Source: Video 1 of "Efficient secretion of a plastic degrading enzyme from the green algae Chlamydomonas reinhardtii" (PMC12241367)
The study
The authors transform C. reinhardtii CC-1690 with the nuclear vector pJP32PHL7, which carries a zeocin resistance gene (ble) and the polyester-degrading enzyme PHL7 fused to a secretion signal, and screen transformants for enzyme activity.

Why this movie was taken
Picked transformants were grown in a 96-well plate, then blotted with a replicator onto a rectangular TAP agar plate with zeocin (15 µg/mL) and Impranil DLN, to recheck their phenotype. Impranil is a polyester polyurethane dispersion that makes agar opaque; it turns clear where degraded. Colour time-lapse of one whole plate; green is the algae. The text says 0.5% Impranil, but the handwritten label seems to read 0.75%. The screen had 84 transformants, six wild-type wells and six blanks; positions are not stated, but a 12-column grid would fit transformants in the top seven rows and wild type in the bottom row (inference). Frame interval, duration and scale are not given.

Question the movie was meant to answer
Do the blotted patches grow on zeocin, and does the opacity of the agar around them change over time?

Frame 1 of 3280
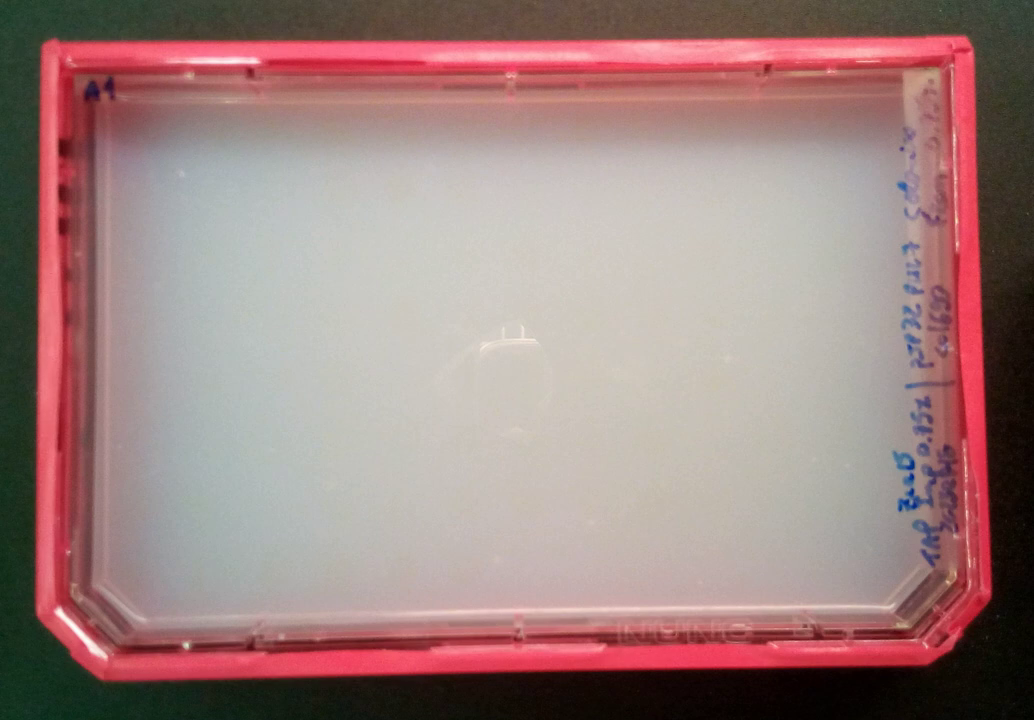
The plate pairs living *Chlamydomonas* with a solid test substrate. Each blotted patch should hold cells from one transformant, feeding on the acetate in TAP and on light if it is supplied. Zeocin cuts DNA, and the Ble protein protects cells by binding the drug, so growth reports expression of the resistance gene. PHL7 is a separate test: its signal peptide should send it through the ER and Golgi and out of the cell, to diffuse into the agar and hydrolyse ester bonds in the Impranil. The intact polymer particles scatter light, so their breakdown should leave a clear halo. Nuclear transgenes in this alga insert largely at random and are often truncated or silenced, so resistant patches may differ widely in clearing. Wild-type patches should fail on zeocin, which makes them a control for selection but a weak one for clearing by growing cells without PHL7.

At this point the system is at its baseline. The agar is milky throughout, so the polyester is still dispersed and no degradation is detectable. No green patches show, so the inoculum, if already blotted, is too sparse to see; cells could be present and alive without enough chlorophyll to register. The outline at the centre is a reflection, not clearing.

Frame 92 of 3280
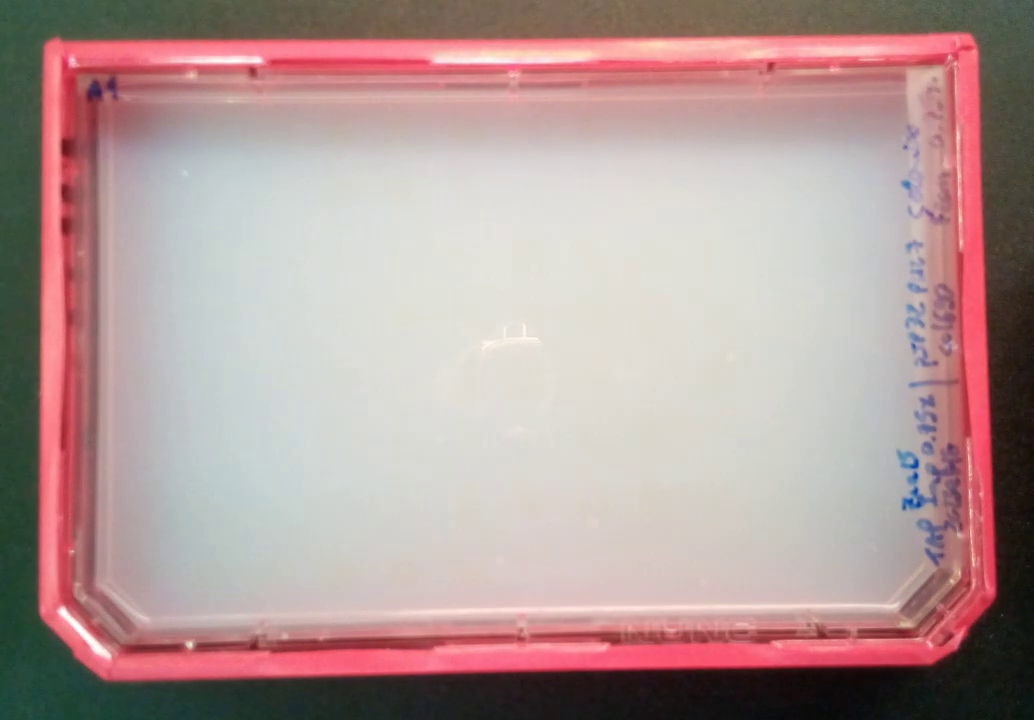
The plate shows no visible change: no patch has greened and the Impranil is still dispersed throughout the agar. The plate and its rim brighten together, which points to exposure or lighting rather than to the polymer; local hydrolysis would instead let the dark background show through.

If the cells have already been blotted, this fits a lag in which sparse survivors adjust to agar and zeocin and have not yet built enough chlorophyll to be seen. In *Chlamydomonas*, a mother cell typically grows severalfold before dividing into several daughters, so a thin inoculum takes several rounds to form a visible patch. The replicator pins could also have carried over PHL7 already secreted in the wells, but any such enzyme has not produced detectable clearing. With no frame interval given, the length of this lag is unknown, and resistant and sensitive patches cannot yet be told apart.

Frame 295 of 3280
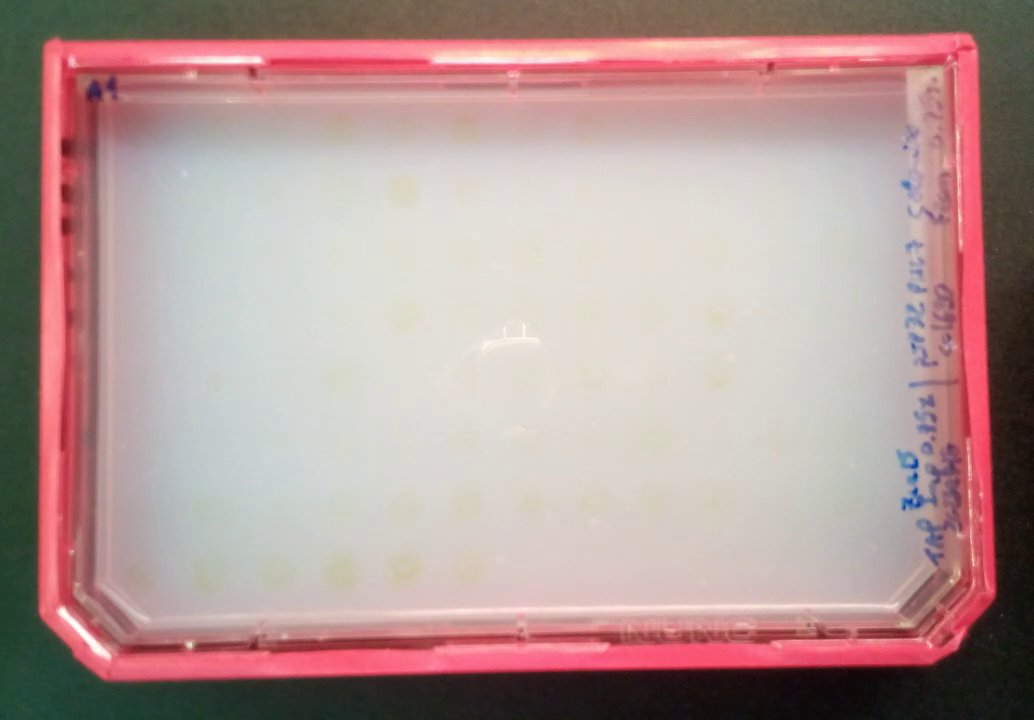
The blotted cells have left their lag and are building visible, chlorophyll-bearing patches, which confirms that the plate was inoculated. Faint green spots emerge gradually on the replicator grid, with the bottom row among the earliest and now the strongest. In the upper seven rows, patches range from distinct to undetectable, as expected if transformants differ in inoculum, growth rate or *ble* expression.

The bottom row holds six patches in consecutive positions followed by six empty ones. This matches the layout published for sister plates of this enzyme, with transformants in the top seven rows, then six wild types and six blanks (PMC12002436). If they are wild type, early greening does not mean resistance. In synchronized *Chlamydomonas* cultures, zeocin blocks nuclear and cell division but not growth in cell size (PMC6678277), so sensitive cells can enlarge and make chlorophyll for a while. They were probably also blotted more densely, which may dilute the drug's effect. Lasting growth or later bleaching should separate escape from delayed killing.

No clear halo surrounds any patch, so PHL7 activity is not yet detectable, and the darkening within patches is most simply chlorophyll absorption.

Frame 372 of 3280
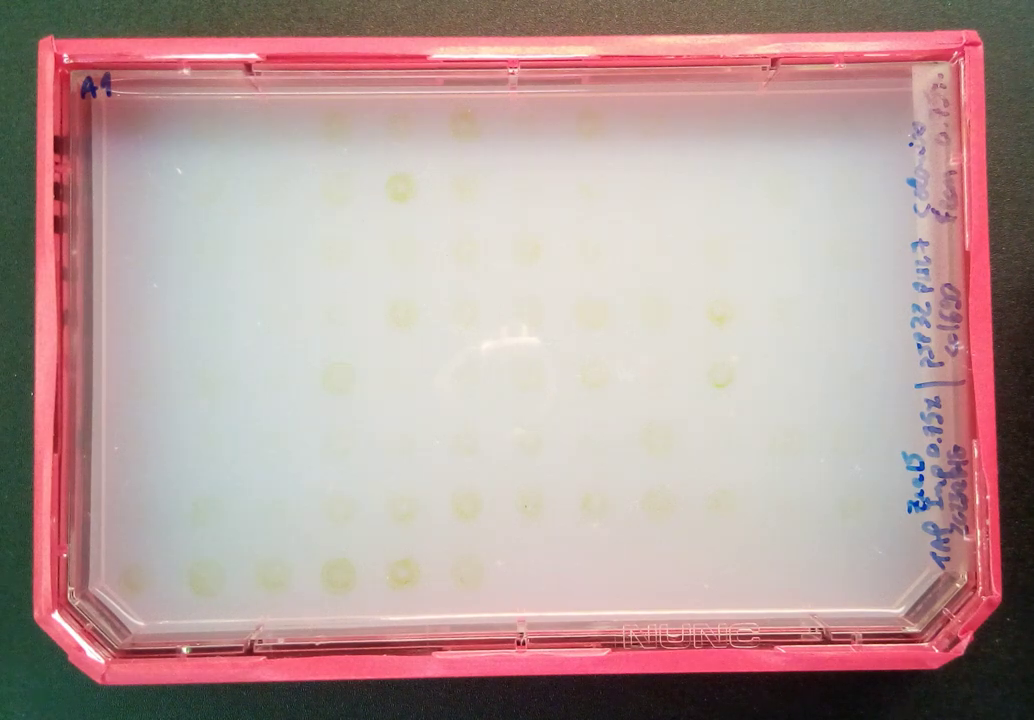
The transformant cells keep multiplying and accumulating chlorophyll: patches in the upper rows deepen steadily, and more grid positions become detectable. Sharper focus exaggerates the contrast with the earlier frame, but greening continues after focus improves. The strongest transformant, in the second row, now rivals the bottom-row patches, so those no longer clearly lead. This fits Ble-protected cells catching up from smaller inocula, although uneven pin transfer could also produce the spread.

The presumed wild-type patches remain green without obvious bleaching, so zeocin has not visibly killed them; this still cannot separate slow killing from real escape.

Growth stays within the pin footprints, as expected for cells that settle on agar and pile up locally. Several patches are denser along a rim or one edge, probably because the blotted liquid left more cells there, though better access to fresh nutrients at the margin could contribute. The surrounding Impranil remains cloudy, so any secreted PHL7 is still below detectable clearing.

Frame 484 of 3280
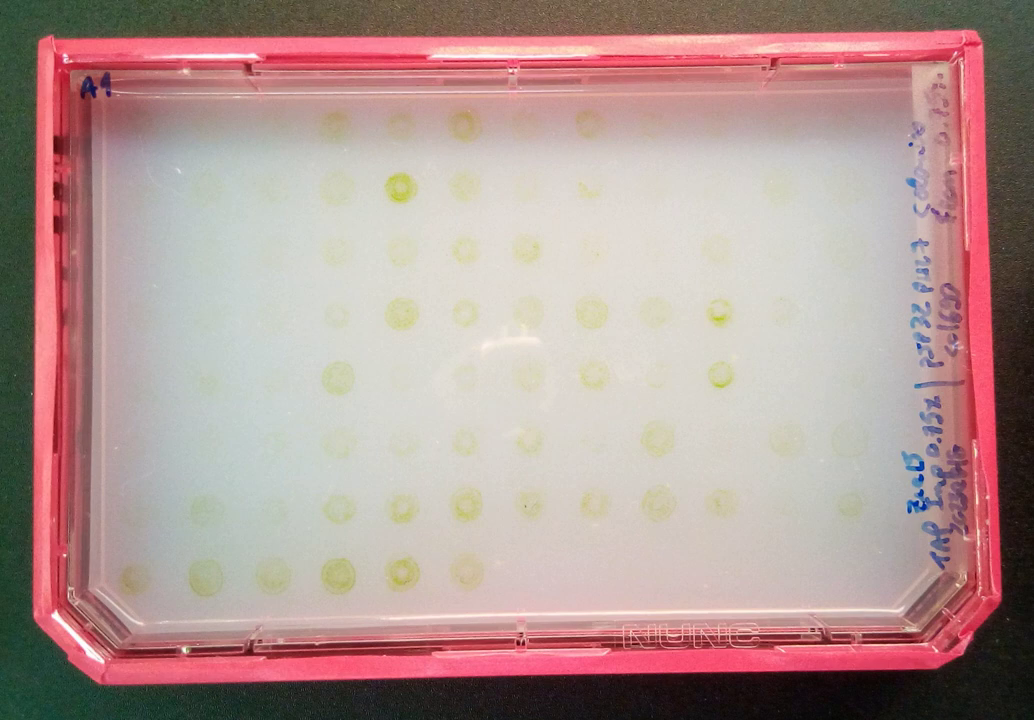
The strongest transformants keep growing and now outpace the presumed wild type. The second-row leader roughly triples its chlorophyll absorption and becomes the greenest patch on the plate, and two right-hand patches in the fourth and fifth rows rise about two- to threefold. The bottom row is still growing too: most of its patches about double, which is no slower than a typical transformant. Zeocin has therefore not yet visibly checked the presumed wild type, and only the fastest Ble-protected transformants have pulled away. Because zeocin blocks division before it stops cell enlargement (PMC6678277), doubling in absorption need not mean that wild-type cells are dividing.

Many weaker transformants also become more distinct, but a sudden gain in image sharpness at the end accounts for part of this, so it should not be read as a burst of growth.

Several patches now show a green ring around a paler centre. That centre is still milky rather than dark, so it reflects fewer cells, probably from uneven pin deposition, and not PHL7 clearing. No halo is detectable, so growth is still running ahead of any visible polyester breakdown.

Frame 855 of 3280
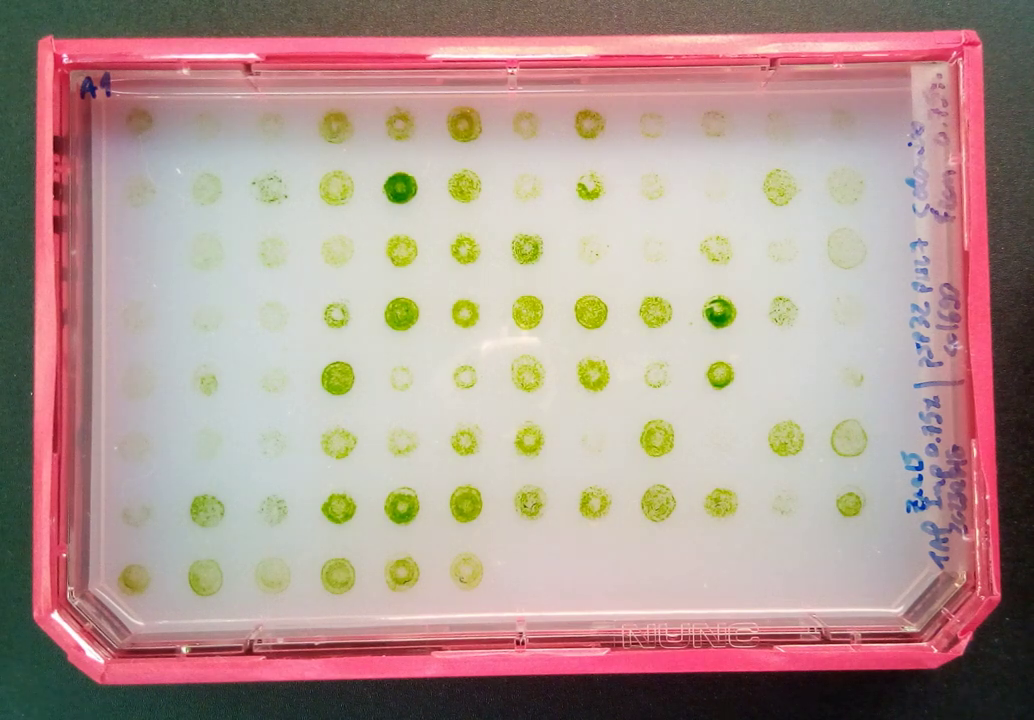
The transformants are now separating by how well they grow on zeocin. The second-row leader fills its pale centre and turns deep green, and several patches in the fourth, fifth and seventh rows thicken steadily, as expected if Ble lets most of their cells keep dividing. The typical transformant gains about sevenfold in absorption, equal to a doubling roughly every 130 frames. The infilling supports the pale centres having been thinly seeded rather than cleared.

Many weaker patches instead resolve into green specks on a faint lawn. These are probably microcolonies from scattered cells that tolerate the drug while their neighbours stall, which could reflect uneven *ble* silencing, mixed picks or sparse seeding.

The presumed wild type is falling behind: most of its patches gain three- to fourfold, and the third only about twofold. Slower but continued gain fits cells that enlarge or manage a few divisions while zeocin damage accumulates, not cells already stopped. The six presumed blanks remain empty.

No halo extends beyond any patch. The darkest patches could hide local Impranil loss beneath them, but dense chlorophyll would look the same, so PHL7 activity remains undemonstrated.

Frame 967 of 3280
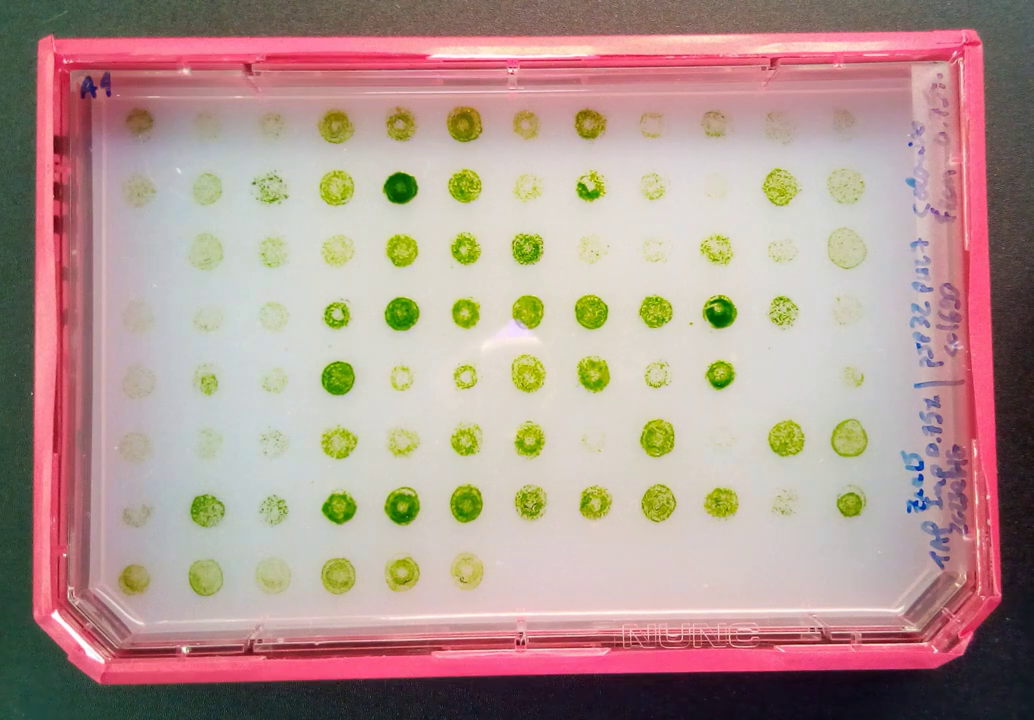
The resistant transformants keep growing fast along the same ranking, the typical patch nearly doubling, with cells thickening patches inside the original footprints rather than spreading over the agar. The strong right-hand patch in the fourth row closes much of its pale gap, and a second-row patch deepens mainly along one crescent, where a dense group of cells is probably dividing while its neighbours lag. The second-row leader changes little, perhaps because its chlorophyll already absorbs most of the light, so stalled darkening need not mean stalled division.

Specks in the weaker patches also strengthen gradually, supporting growing microcolonies. The presumed wild type still gains, by about 20 to 40% in five of its six patches, while the third has stalled. Its gain is well below that of the transformants, consistent with zeocin slowing these cells without yet costing them pigment. Two transformant positions, in the third and fifth rows, remain essentially empty; poor transfer or drug sensitivity could explain either.

The agar stays cloudy right up to even the densest patches, so strong growth on zeocin has not yet been matched by detectable PHL7 clearing.

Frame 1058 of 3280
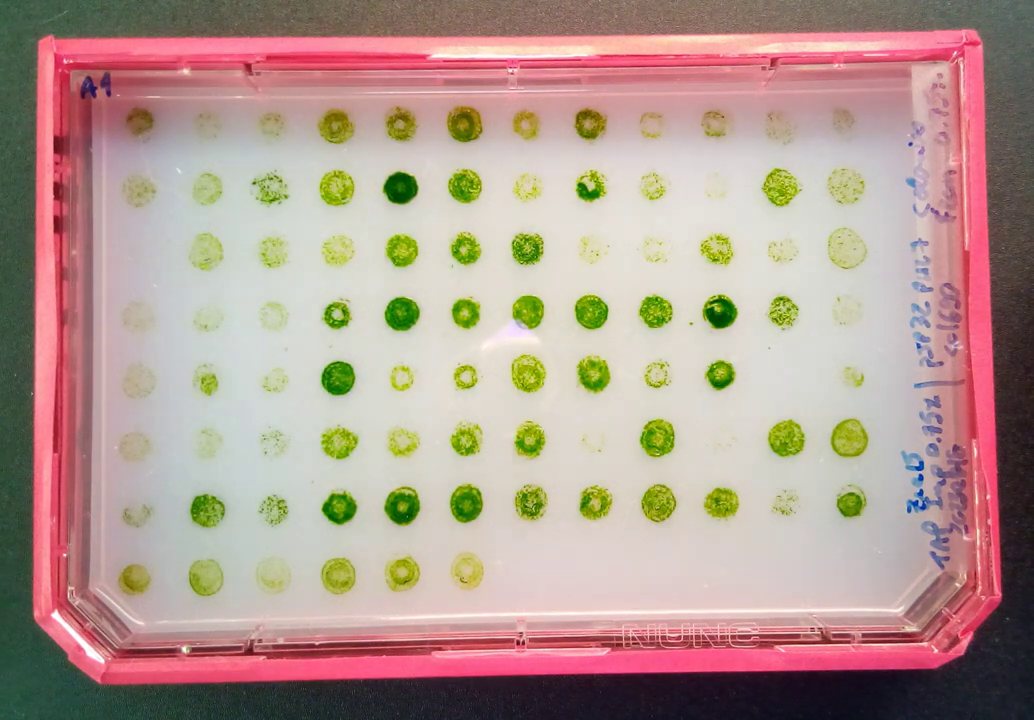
The resistant transformants are still in fast growth, the typical patch gaining about half again as much absorption, with little change in ranking. The strong right-hand patch in the fourth row closes most of its remaining gap, the left-hand ring in that row thickens, and specks in a third-row patch become denser and begin to merge. Infilling from existing cells fits local division by settled cells whose daughters stay beside the mother. Weak patches are growing too: the speckled and pale patches of the left and right columns gain about 40% or more, while the blanks stay flat and the presumed wild type gains less, so a contrast shift cannot explain it.

The presumed wild type gains only about 6 to 25% and shows no clear bleaching. Slowing without pigment loss fits cells whose division is failing while they remain alive and pigmented, but uneven inoculum or the drier plate edge could also slow this row.

The Impranil stays cloudy around every patch, so any secreted PHL7 has still not produced a detectable halo.

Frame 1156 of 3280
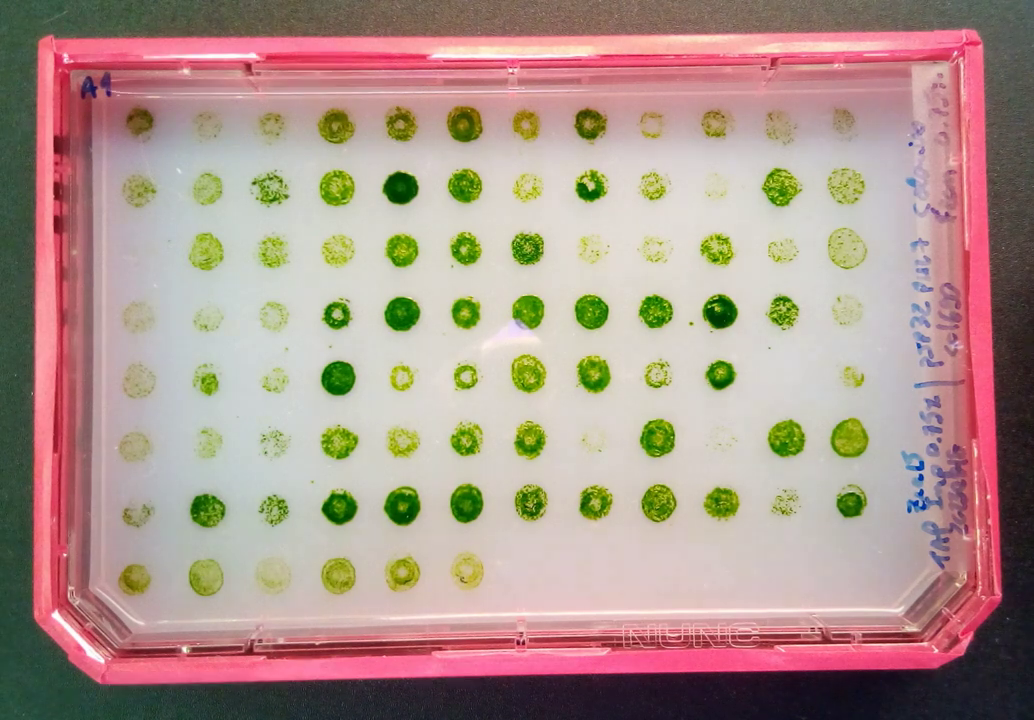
The resistant transformants keep multiplying inside their footprints, the typical patch again gaining about half in absorption. The earliest leaders now deepen only slightly, probably because they already absorb most of the light, so the visible growth has passed to slower patches: the second patch in the third row doubles, and the speckled patches there and in the left column gain by roughly half. The blanks stay flat, so a contrast shift does not account for this.

A few tiny green colonies also sit off the grid, most clearly beside strong fourth-row patches. They probably come from droplets or cells displaced during blotting. Their visible greening without dense neighbours suggests that Ble protects these cells on their own, and that resistance there does not depend on a thick lawn diluting the drug, though particles of already-grown algae cannot be excluded.

The presumed wild type is stalling: the first two patches still gain, three are nearly flat, and the third has begun to lose pigment. That fits zeocin arresting these cells patch by patch. The Impranil remains cloudy around every patch, so growth continues without detectable extracellular clearing by PHL7.

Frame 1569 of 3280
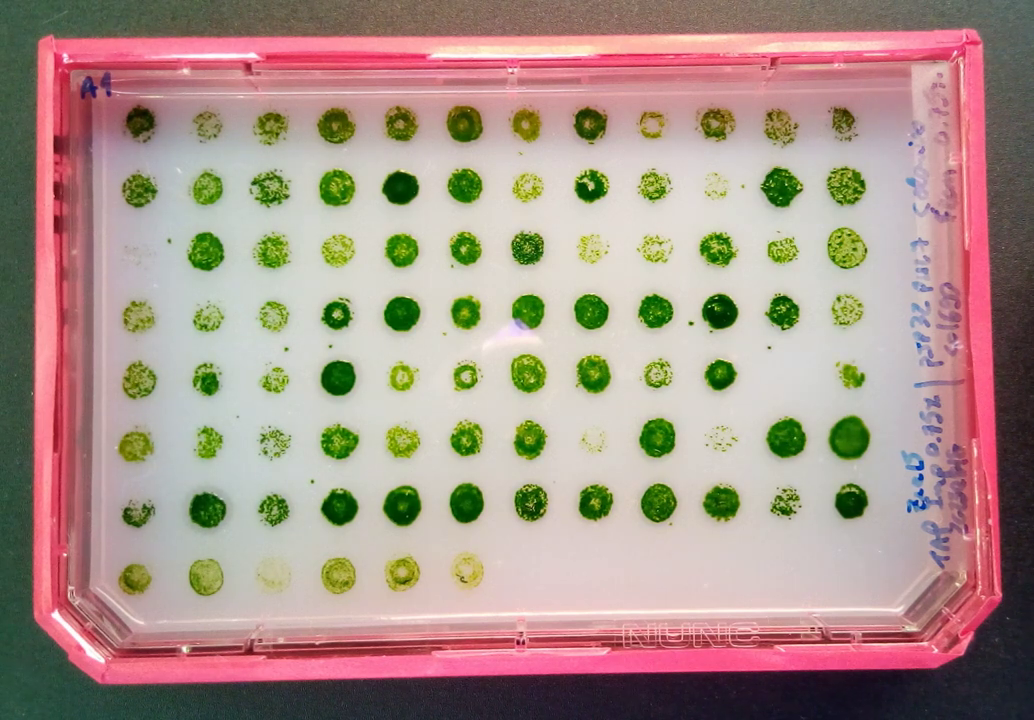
The slower transformants are now catching up, while the earliest leaders change little, probably because their chlorophyll absorption is near its limit. The second patch in the third row and the last in the sixth steadily turn from pale lawns to dense green, and left-column patches also deepen. In the last third-row patch, dark specks enlarge within a pale lawn, supporting resistant microcolonies arising among stalled cells. Faint specks also appear at the previously empty first third-row position; its fifth-row counterpart remains blank.

Growth is slowing overall, and the presumed wild type has passed its peak. Its third and sixth patches lose pigment, the fourth and fifth level off, and only the first two still gain, which argues against general loss of selection.

The Impranil now gives its first clear response. A darker ring develops on all sides of the second seventh-row patch, about 5% darker than distant agar and reaching roughly 0.6 mm from the cells if the grid has the usual 9 mm spacing. PHL7 secreted by that dense, growing clone and diffusing outward is the likeliest cause. Around most other patches the change is still small, and no comparable ring surrounds the presumed wild type.

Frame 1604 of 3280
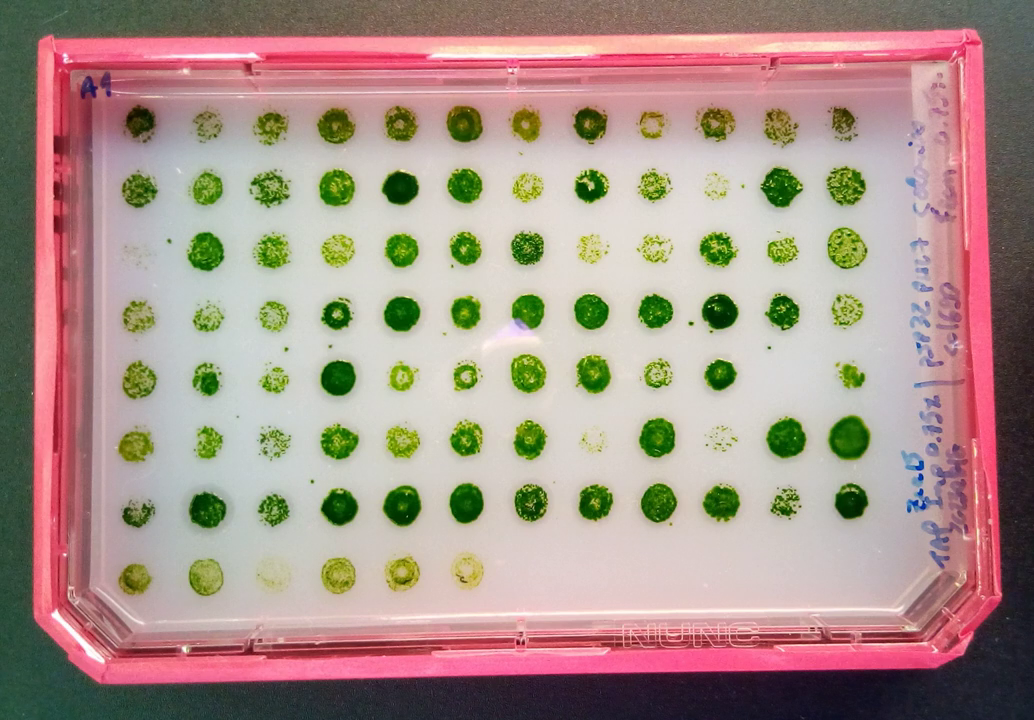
Little changes in the cells over this short interval, though the late transformants have not stopped. Dense patches keep their outlines, while in the speckled last third-row and first fifth-row patches the covered area creeps up, which fits microcolonies still enlarging. An interval this short is well below one doubling at the present rate, so near-stasis does not show that division has ended.

The presumed wild type is flat to slightly paler, with the third patch fading most, and the blank fifth-row transformant position stays empty.

The ring around the second seventh-row patch persists and deepens slightly, without measurable widening. A small gain in depth inside a fixed zone is what PHL7 would give if it cuts the polymer slowly where it has already diffused; outward expansion over a longer interval would make the stronger case. Elsewhere the Impranil is only faintly altered.

